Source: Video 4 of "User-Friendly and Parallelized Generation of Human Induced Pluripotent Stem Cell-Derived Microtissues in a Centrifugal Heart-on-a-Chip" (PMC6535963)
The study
The authors build a microfluidic chip in which heart muscle cells are spun by centrifuge into small dog bone-shaped chambers (shaft 150 µm wide, 1 mm long) to make cardiac microtissues, and measure tissue movement from video with their optical flow software, OpenHeartWare.

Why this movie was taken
Most tissues in the study come from human stem cell-derived cardiomyocytes; this one is made from neonatal rat ventricular cardiomyocytes, to try another cell type in the chip. It is labelled d8 (presumably day 8 of chip culture). No drug test is mentioned for it; the rat culture medium contains bromodeoxyuridine. Bright-field, no fluorescent marker. The two upper panels show the same field; the right one is overlaid with red arrows for the local motion computed by the software. Below, the spatially averaged speed (µm/s) is plotted against time (s), about 11 s in all; a red dot marks the current frame. Videos were captured at 17 frames per second. No scale bar.

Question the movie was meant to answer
Does the rat tissue move, and if so, how is the motion distributed in space and time?

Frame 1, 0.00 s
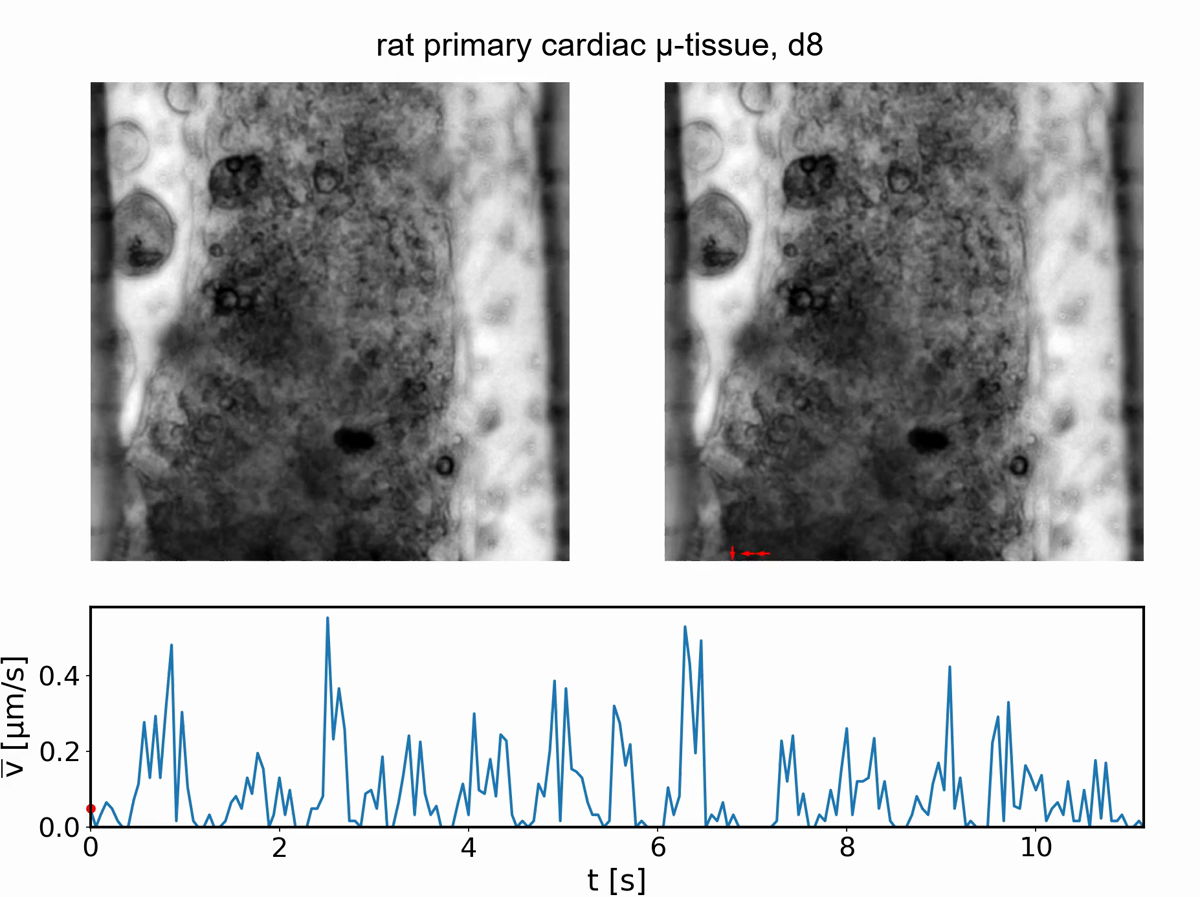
This is a strand of neonatal rat ventricular muscle, packed by centrifugation into a chamber and now apparently eight days old. Its cardiomyocytes are probably mixed with some fibroblasts, whose proliferation the bromodeoxyuridine in the medium restrains. The cells have merged into a dense, granular mass in which single cells are hard to make out, with smooth margins set back from the chamber walls, consistent with cell-cell adhesion and compaction. Rounded, vesicle-like bodies on and beside the tissue are probably dying or poorly integrated cells.

In neonatal rat myocytes generally, spontaneous depolarization opens L-type calcium channels, calcium release from the sarcoplasmic reticulum activates the sarcomeres, and reuptake lets them relax. Gap junctions can spread excitation so that neighbours contract together. The movie asks whether this tissue moves that way: as one unit, or only in patches. It reports motion, not voltage, calcium or force.

At this moment the tissue is almost at rest. Mean speed is about 0.05 µm/s, and the only motion arrows lie in the dense tissue at one end of the field. The full trace already shows irregular bursts reaching about 0.55 µm/s between near-zero pauses; a field-wide average this low could conceal faster, local contractions.

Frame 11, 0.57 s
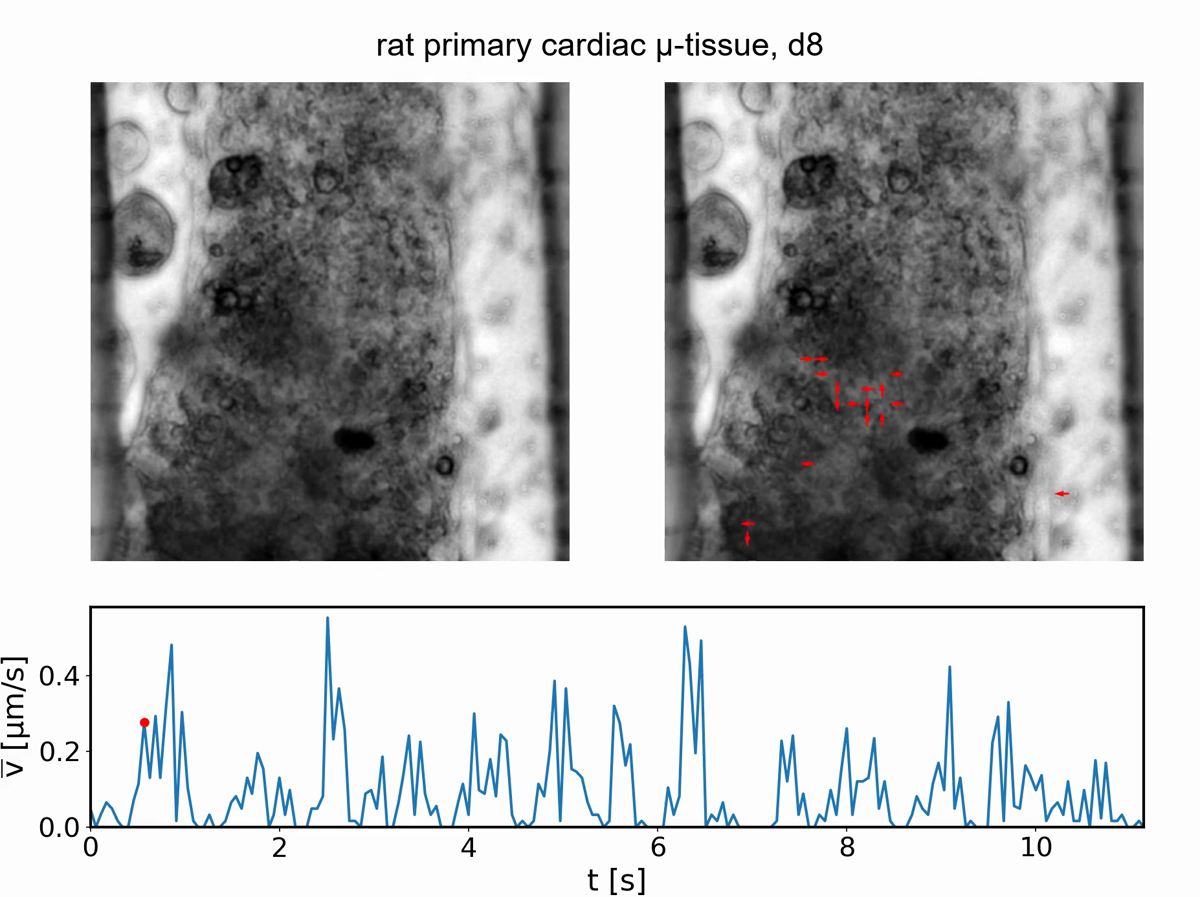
A small patch of muscle lying between the strand's core and the gap that holds large rounded debris is beginning to contract, while nearly all the rest stays still. Mean speed is zero at 0.40 s; a few motion vectors appear at 0.46 s, and by 0.57 s about a dozen form a cluster here, with mean speed near 0.28 µm/s. A rise within about 0.2 s fits the fast calcium-driven shortening of neonatal rat myocytes.

The vectors look mixed but mostly point inward: those on the gap side point toward the core, those nearer the dark inclusion mostly point back, and the rows on either side close in along the strand. A few shortening cells that pull in quiet neighbours would do this. The strand's outline does not shift, so excitation has either not spread or is not producing detectable motion elsewhere.

At 0.2–0.3 s the opposite margin, beside a small ring-like body, also moved weakly, which may be another small contraction. Isolated vectors also appear on the chamber wall and in the tissue-free gap, so single arrows, including those at the start, may be noise.

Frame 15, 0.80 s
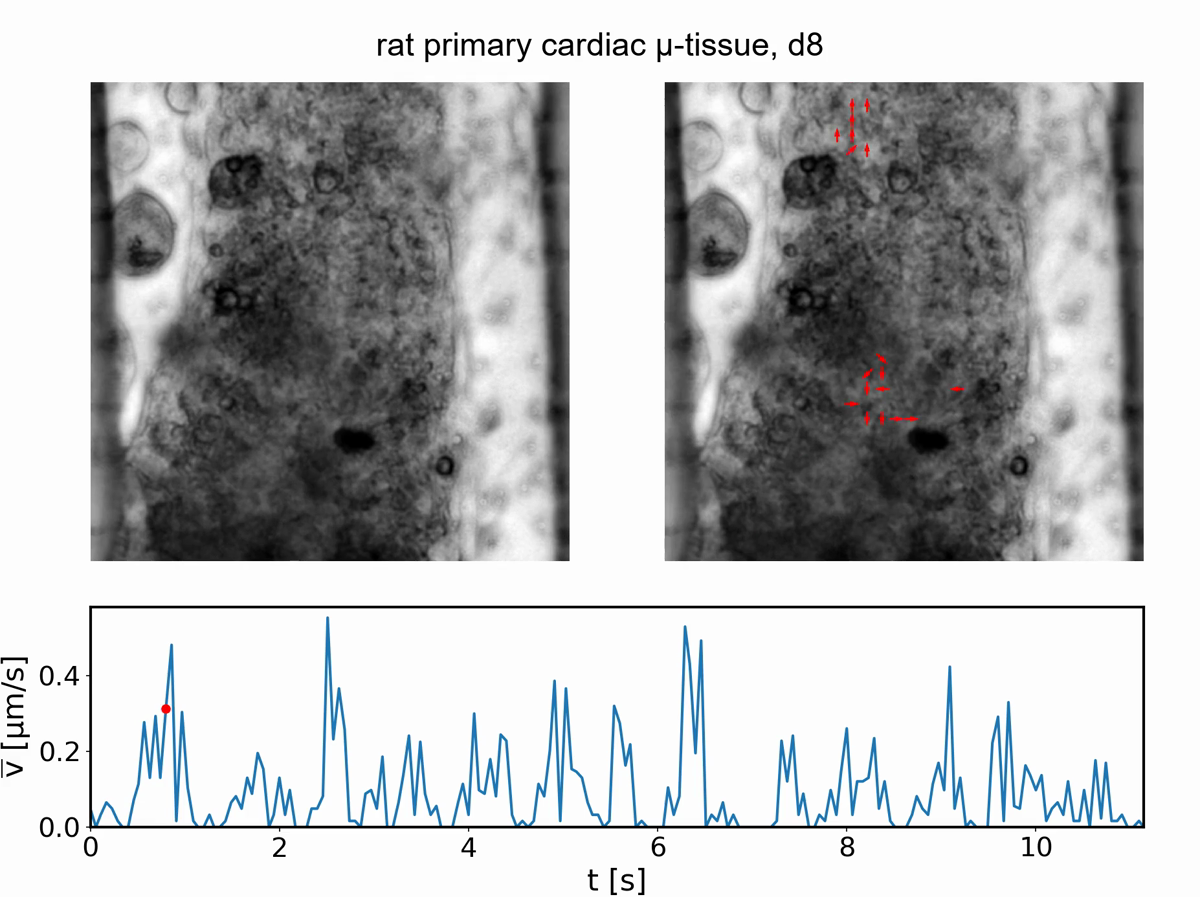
A second site joins in at the far end, so the tissue is moving in separate patches rather than as one unit. At 0.69 s a dozen vectors near the large vesicle-like body line up along the strand and point toward the core; by 0.80 s vectors there point the opposite way. The tissue itself shows a shortening: the far end shifts toward the core while the tissue on the core side shifts toward the far end, so the pulling cells lie between them, inside the field. Little else in that stretch moves except this narrow line.

The first patch passes its peak near 0.7 s and is already returning as a neighbouring group, closer to the dark inclusion, starts to move by 0.80 s; this second group is the core patch. Mean speed swings between about 0.13 and 0.31 µm/s because several short twitches overlap, not because one contraction is ragged.

The patches may pace independently, or excitation may cross silent tissue without visible shortening; motion alone cannot tell.

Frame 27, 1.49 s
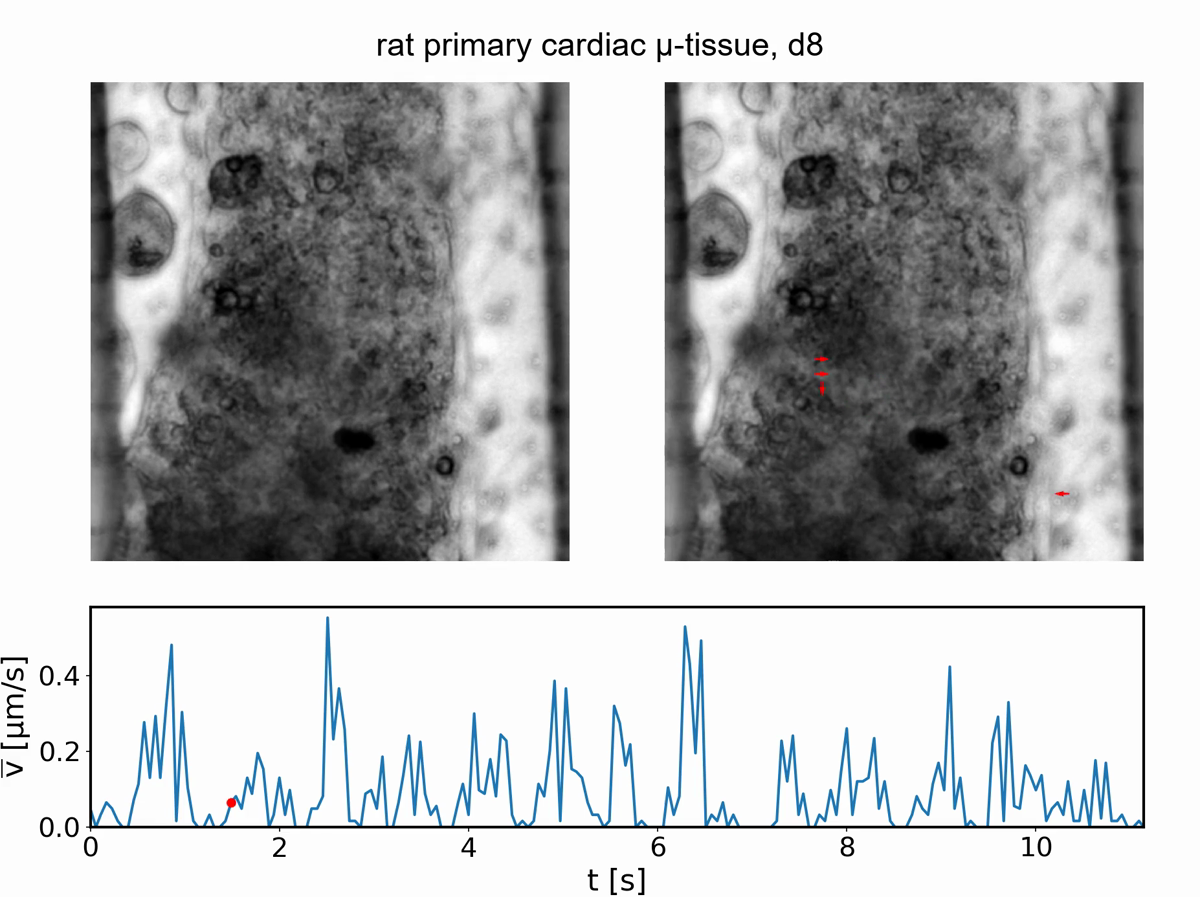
The core muscle completes one twitch and the tissue pauses. Mean speed peaks near 0.48 µm/s at 0.86 s, drops almost to zero at 0.92 s and rebounds to about 0.3 µm/s at 0.97 s. The dip is the turning point between shortening and relaxation: at nearly every shared position the core vectors at 0.97 s point opposite to those at 0.86 s. The mixed directions are therefore an orderly pattern, as expected if fibres with several orientations pull together and then let go. A few core vectors remain at 1.03 s, and by 1.14 s the tissue is still for about 0.3 s.

At 1.49 s three vectors appear in the patch on the gap side of the core, the one that twitched first, with two pointing inward as they did at 0.57 s. They are few, and mean speed is only about 0.06 µm/s, but the repeated place and direction suggest the same cells starting a second beat, about 0.9 s after the first. A lone vector in the tissue-free gap recurs with changing direction, so single arrows still sit close to the noise level.

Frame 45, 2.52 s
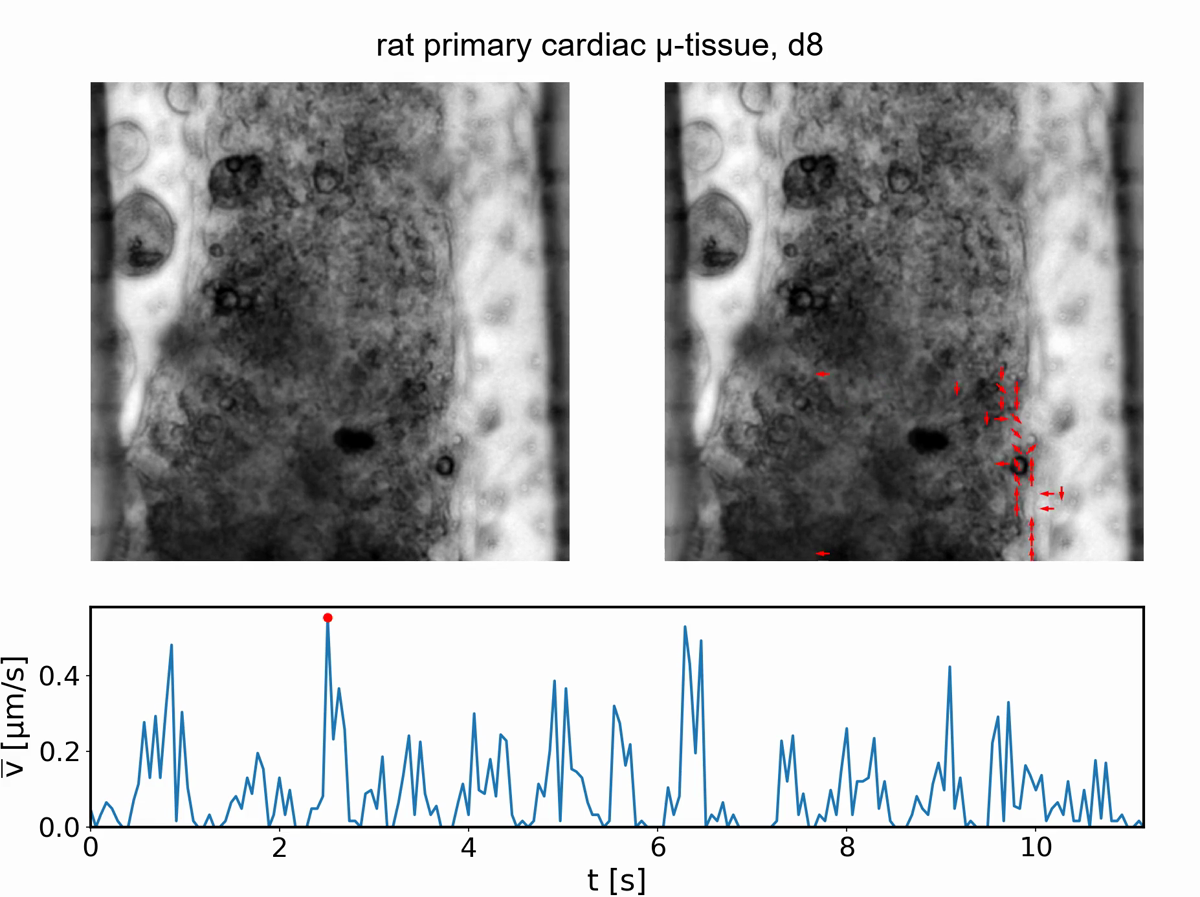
A band of muscle along the margin next to the tissue-free gap now contracts abruptly, while most of the strand stays still. Mean speed jumps from below 0.1 to about 0.55 µm/s within one frame interval, the highest in the trace. Along this edge, vectors from either side point mostly toward the small ring-like body, as expected if marginal myocytes shorten along the strand's length and pull their neighbours inward.

Before this, the patch on the gap side of the core completed its second beat near 1.60 s, muscle still closer to the debris-containing gap moved at about 1.8 s, and the far-end site shortened again near 1.77 s, all within a weak burst of about 0.2 µm/s. All was still at 2.17 s. The gapward patch then gave a third, smaller beat near 2.5 s. Its three beats are spaced about 0.9 s apart, so this group seems to keep its own regular pace.

Different sites dominating successive bursts suggests several pacemaker groups or incomplete coupling, though motion cannot distinguish these. The recurring gap vector now sits beside the active margin, so it may be material tugged by the tissue rather than pure noise.

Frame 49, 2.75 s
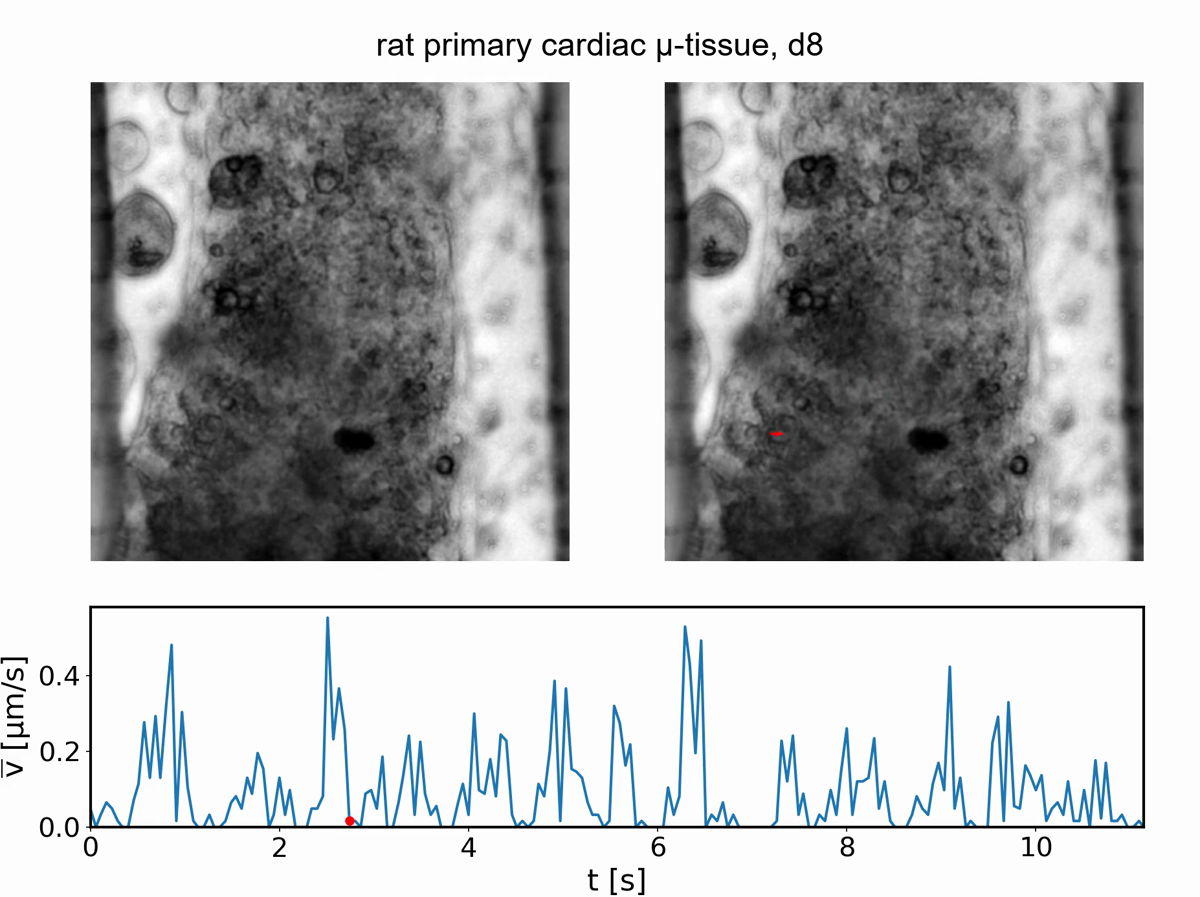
The marginal muscle completes one twitch and relaxes, giving the clearest contraction-relaxation cycle so far. Vectors along this edge still converge on the small ring-like body at 2.57 s, but fewer remain as mean speed falls to about 0.23 µm/s. By 2.63 s vectors at the same sites have reversed and point away from it, and they still do at 2.69 s. By 2.75 s the edge shows none.

The two speed peaks are therefore shortening, then re-lengthening. The second is lower (about 0.37 against 0.55 µm/s), but the plotted speed mainly counts how many places move by a detectable step, so it says little about how fast each cell moves. The tissue itself gives better timing: the edge is drawn in within about 0.1 s, and roughly a fifth of that displacement still remains at 2.75 s. A slower, tapering return fits calcium reuptake letting the sarcomeres relax while stretched neighbours and matrix pull the cells back.

A few vectors flicker in the dense end, but the core does not join in, so the twitch stays local. The gap vectors vanish during relaxation instead of reversing, which weakens the idea that tissue tugs material there.

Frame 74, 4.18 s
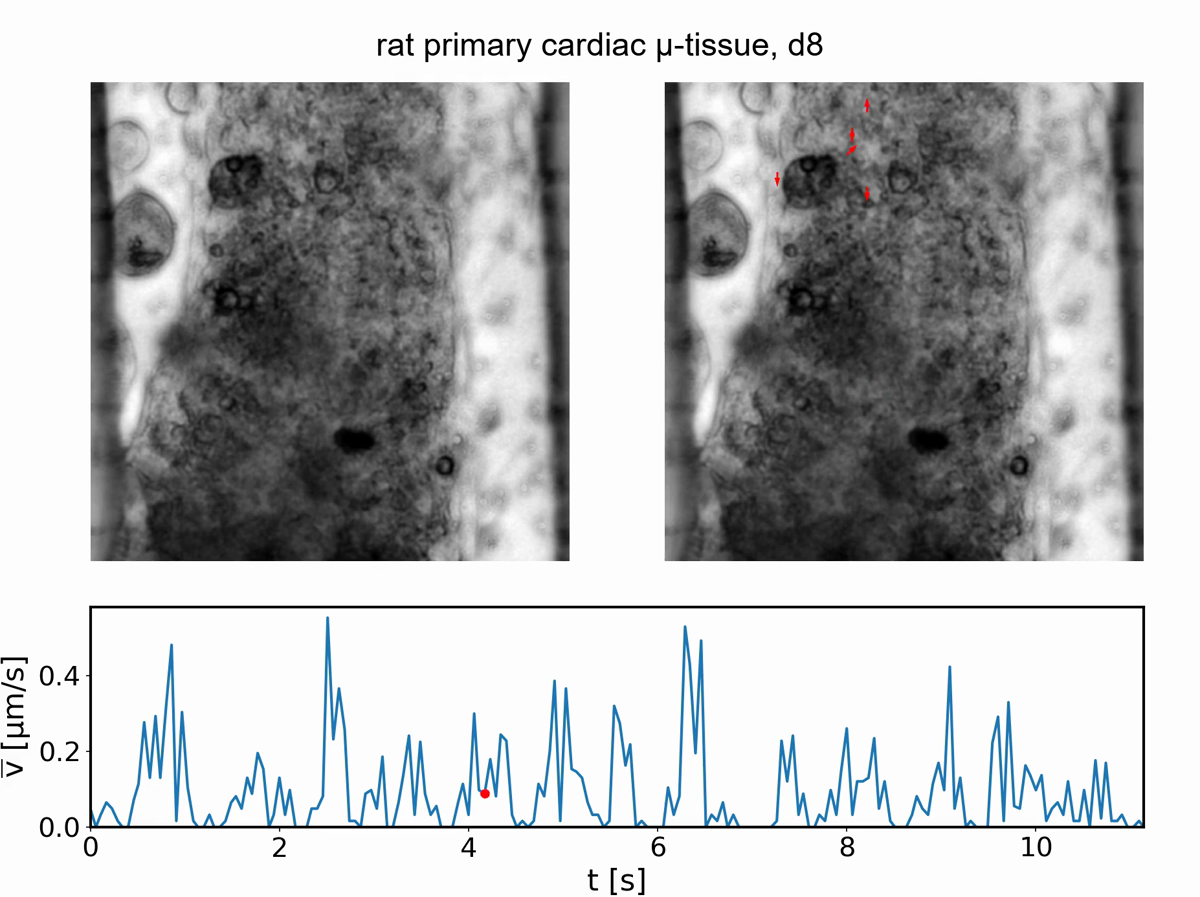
The muscle goes on twitching weakly in patches, and activity has shifted back to the far-end site beside the large vesicle-like body. Near 3.05 s the far end shifts toward the core while tissue on the core side shifts toward the far end, and vectors reverse between 2.98 and 3.09 s: a local shortening and return like that at 0.8 s. A smaller one follows near 3.66 s.

The events around 4 s are more complex. At 4.06 s, the busiest moment here (about 0.30 µm/s), the site has been pulled away from the core, all in one direction, as if by cells beyond the field. By 4.18 s it has swung past its resting place into the convergent shortening again, so two sources probably act on it.

Between these, the gapward patch beats once more. The two speed peaks near 0.24 µm/s on either side of 3.43 s are its shortening and return, about 0.9–1.0 s after its last beat, so its regular pace holds. The marginal muscle shows no vectors after its return, and so does not follow either site. At 3.95 s the tissue also moves where the opposite margin meets the chamber wall, possibly another weak site.

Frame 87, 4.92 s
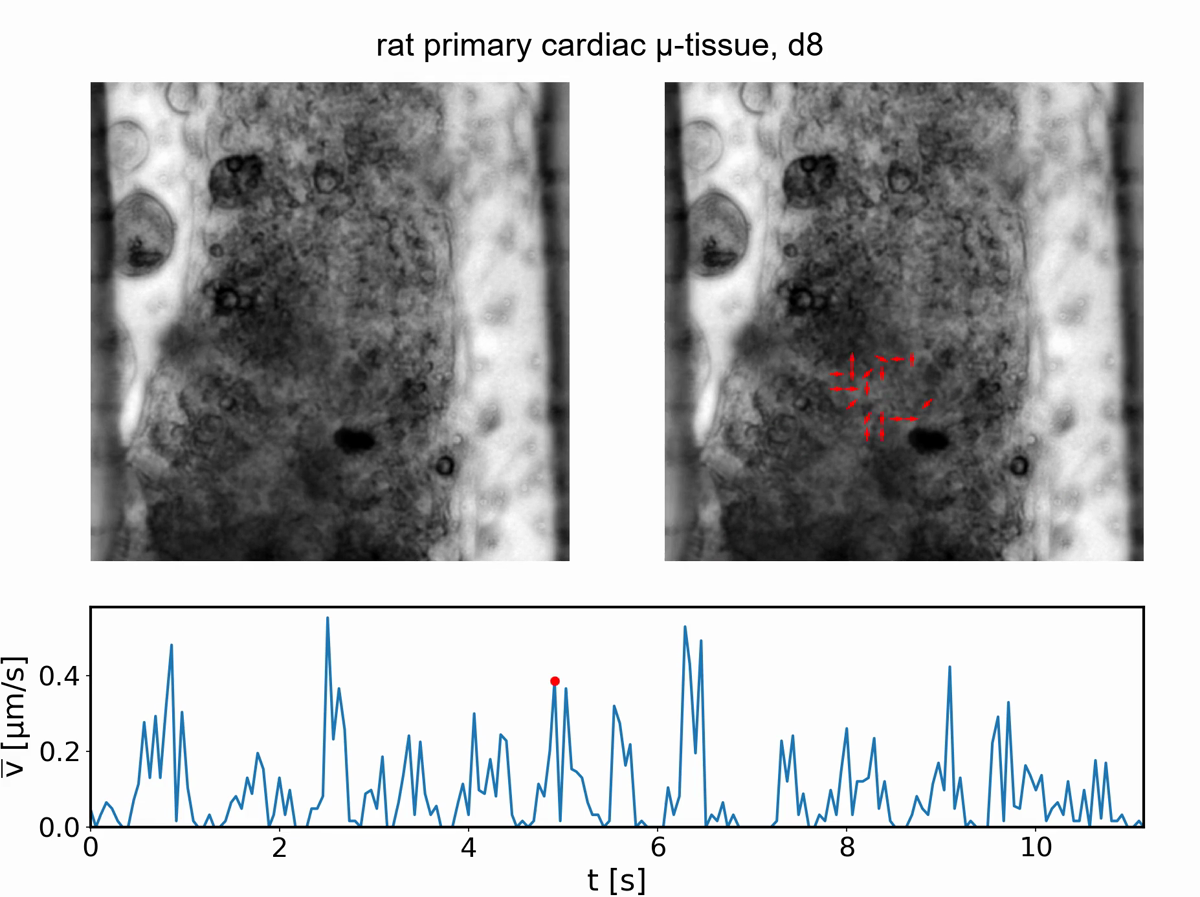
The core muscle, last seen twitching at about 0.9 s, begins to contract again, confirming it as a recurring contractile site. By 4.92 s its vectors are densely grouped beside the dark inclusion, with mean speed near 0.38 µm/s. Nearly all lie in the same places and point the same ways as in the first core twitch, four seconds earlier, so the mixed directions reflect a fixed arrangement of fibres rather than noise.

Before that the gapward patch beat at about 4.35 s, its fifth beat at a spacing of 0.9–1.0 s. The muscle between it and the debris-containing gap moved with it or just after, and the tissue linking it to the dense end was drawn toward that end; scattered vectors in the dense end at 4.41 s belong to this moment. By 4.58 s all was nearly still.

If the shaft's 150 µm width sets the scale, the far end and these patches lie within roughly 100 µm. Excitation crosses neonatal rat monolayers at about 0.2–0.3 m/s (PMC3564921), well under a millisecond for that distance. The lag of more than 0.1 s after the far-end event argues against ordinary conduction. The far end now leads the gapward patch, whereas at 0.8 s it lagged, which favours separate pacing.

